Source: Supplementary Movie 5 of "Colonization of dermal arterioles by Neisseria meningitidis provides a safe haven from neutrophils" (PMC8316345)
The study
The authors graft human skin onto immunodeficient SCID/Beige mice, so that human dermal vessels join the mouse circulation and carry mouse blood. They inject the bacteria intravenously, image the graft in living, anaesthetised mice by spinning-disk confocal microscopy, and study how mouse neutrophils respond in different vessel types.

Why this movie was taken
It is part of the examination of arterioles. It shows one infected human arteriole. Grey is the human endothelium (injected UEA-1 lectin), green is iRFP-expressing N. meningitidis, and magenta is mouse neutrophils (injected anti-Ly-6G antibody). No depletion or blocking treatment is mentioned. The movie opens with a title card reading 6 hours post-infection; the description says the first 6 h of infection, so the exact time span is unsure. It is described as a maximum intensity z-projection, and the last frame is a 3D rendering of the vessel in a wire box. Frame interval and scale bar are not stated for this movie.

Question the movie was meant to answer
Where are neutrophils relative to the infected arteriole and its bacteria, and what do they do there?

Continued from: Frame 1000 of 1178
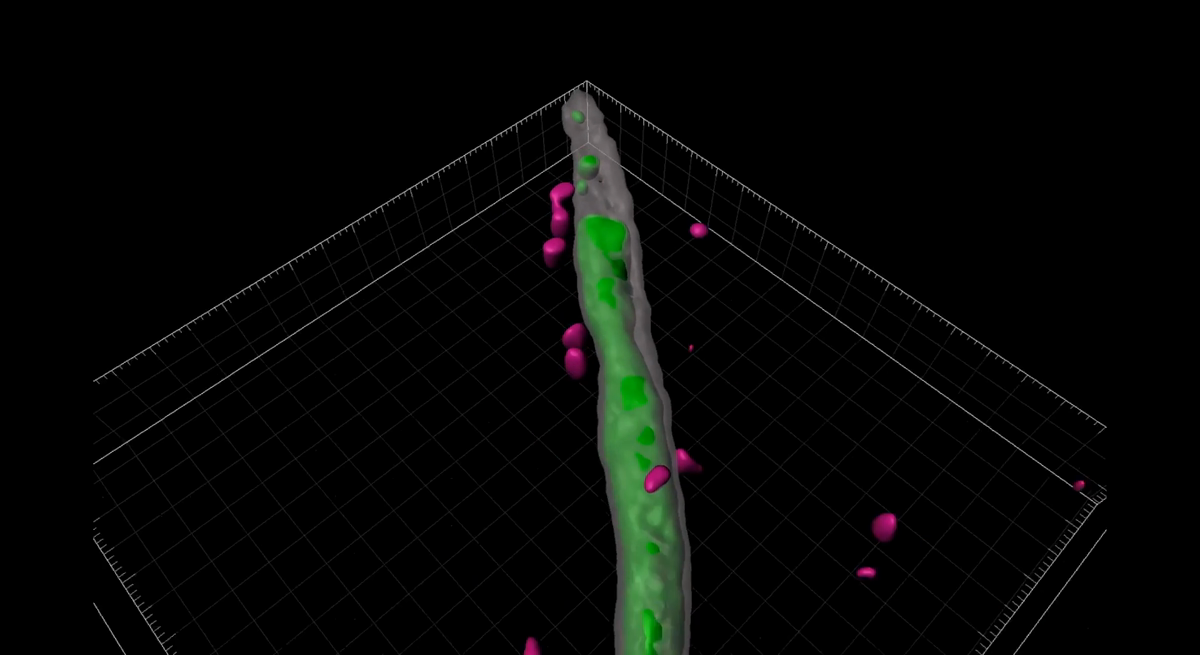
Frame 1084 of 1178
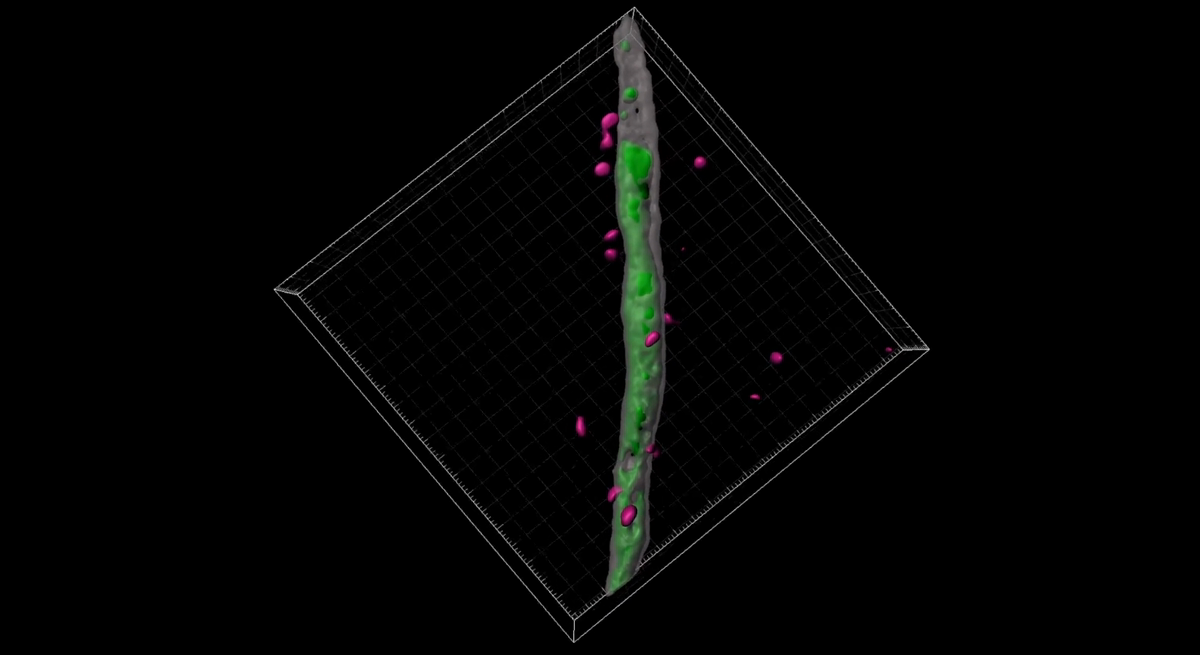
The infection is still the fixed 6 h volume, but with nearly the whole arteriole in view, its organisation is clear: meningococci occupy about three-quarters of the length of the UEA-1-walled segment, while most Ly-6G-positive cells are spread along its flanks or lie farther out in the dermis. The pair opposite the mid-vessel cap separates into two bodies from this angle, so their overlap came from the viewpoint.

My suggestion that wall-pressed bacteria set the one-sided gathering weakens. One elongated, waisted Ly-6G body and a rounded one sit beside the wall around the column's ragged end, where bacteria become sparse. A diffuse cue, a neighbouring unlabelled venule or leftover attraction from earlier could place them there.

Only two bodies lie broadly over the lumen, the mid-vessel cap and the large cell beyond the bacterial break. The earlier tilt lifted the large cell clear of the bacteria, so it is probably outside; the cap sits where the imaged volume ends, level with the exposed bacteria, so its side of the wall cannot be decided. The break itself still holds no visible neutrophil, so the picture favours perivascular recruitment over luminal feeding.

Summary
A human arteriole in the skin graft carries mouse blood, and circulating meningococci can colonise its human endothelium. In other work, type IV pili anchor the bacteria (PMC3554624), while arterioles support little neutrophil adhesion, mainly because their endothelium differs from that of venules (PMC5438556). At 0:00 the UEA-1-labelled wall was continuous and about 40 µm across, with no distinct iRFP bacteria or recruited neutrophils. A faint bacterial patch appeared at 1:40, several patches by 2:20, and bacteria ran the whole imaged length at 3:00. By 3:20 the bacterial area had fallen by a third to a half; it then partly recovered until about 5:00 and levelled off, leaving one end bare and a gap near the far end. Local growth plus capture from blood probably drove the first spread. Neutrophils were in the tissue from 0:20 and briefly touched the wall at 0:40 and 1:00; seven or eight lined the vessel from 3:20. Around then the arteriole straightened and narrowed to about 34 µm. The 6:00 rendering shows meningococci filling the vessel unevenly inside the wall, with most neutrophils beside it or farther out in the dermis.

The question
The movie answers where the neutrophils are fairly clearly, and what they do only partly. Most lie outside the infected arteriole, at distances from wall contact to well into the dermis. The projection at frames 307–394 shows them flanking the vessel; the tilt at frame 619 and surfaces at frames 757–1084 separate most of them from the bacteria. Two cases stay open: the mid-vessel cap, which lies at the top limit of the imaged volume, and the cell with a veiled tip near the far end (frames 757–829). The neutrophils gather and reposition around the vessel, but no wall crossing or phagocytosis is visible. Neutrophils clear of the vessel contain no detectable iRFP, whereas in the same study's venule movie engulfed bacteria are obvious inside them. Twenty-minute sampling, surface thresholds and axial blur could still hide brief entry or feeding.

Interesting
First, neutrophils reached the arteriole's outside without visible crossing of its wall, and a few touched it before bacteria were detectable. They may leave nearby venules and migrate through the dermis (moderate confidence, because unlabelled mouse vessels could be present). Labelling all vessels and tracking neutrophils every minute would test this.

Second, bacteria covered both ends at 3:00 but had largely gone from them by 3:20, just as neutrophils arrived; the far stretch partly refilled and the other end stayed bare to 6:00. Aggregate detachment, local clearance or vessel movement could explain it (low confidence in any one cause). Faster 3D imaging with and without neutrophil depletion, plus a flow tracer, would help separate them.

Third, the bacterial column leaves a UEA-1-bounded strip and a break that contain no visible neutrophil at 6:00. The break persists in the same stretch from 3:40, with neutrophils often over or beside it. These spaces could be residual blood channels, trapped blood cells, locally cleared sites or weakly labelled bacteria (moderate confidence that they are real, low on their cause). Injected fluorescent dextran or beads with red-cell and platelet labels would test perfusion and contents.

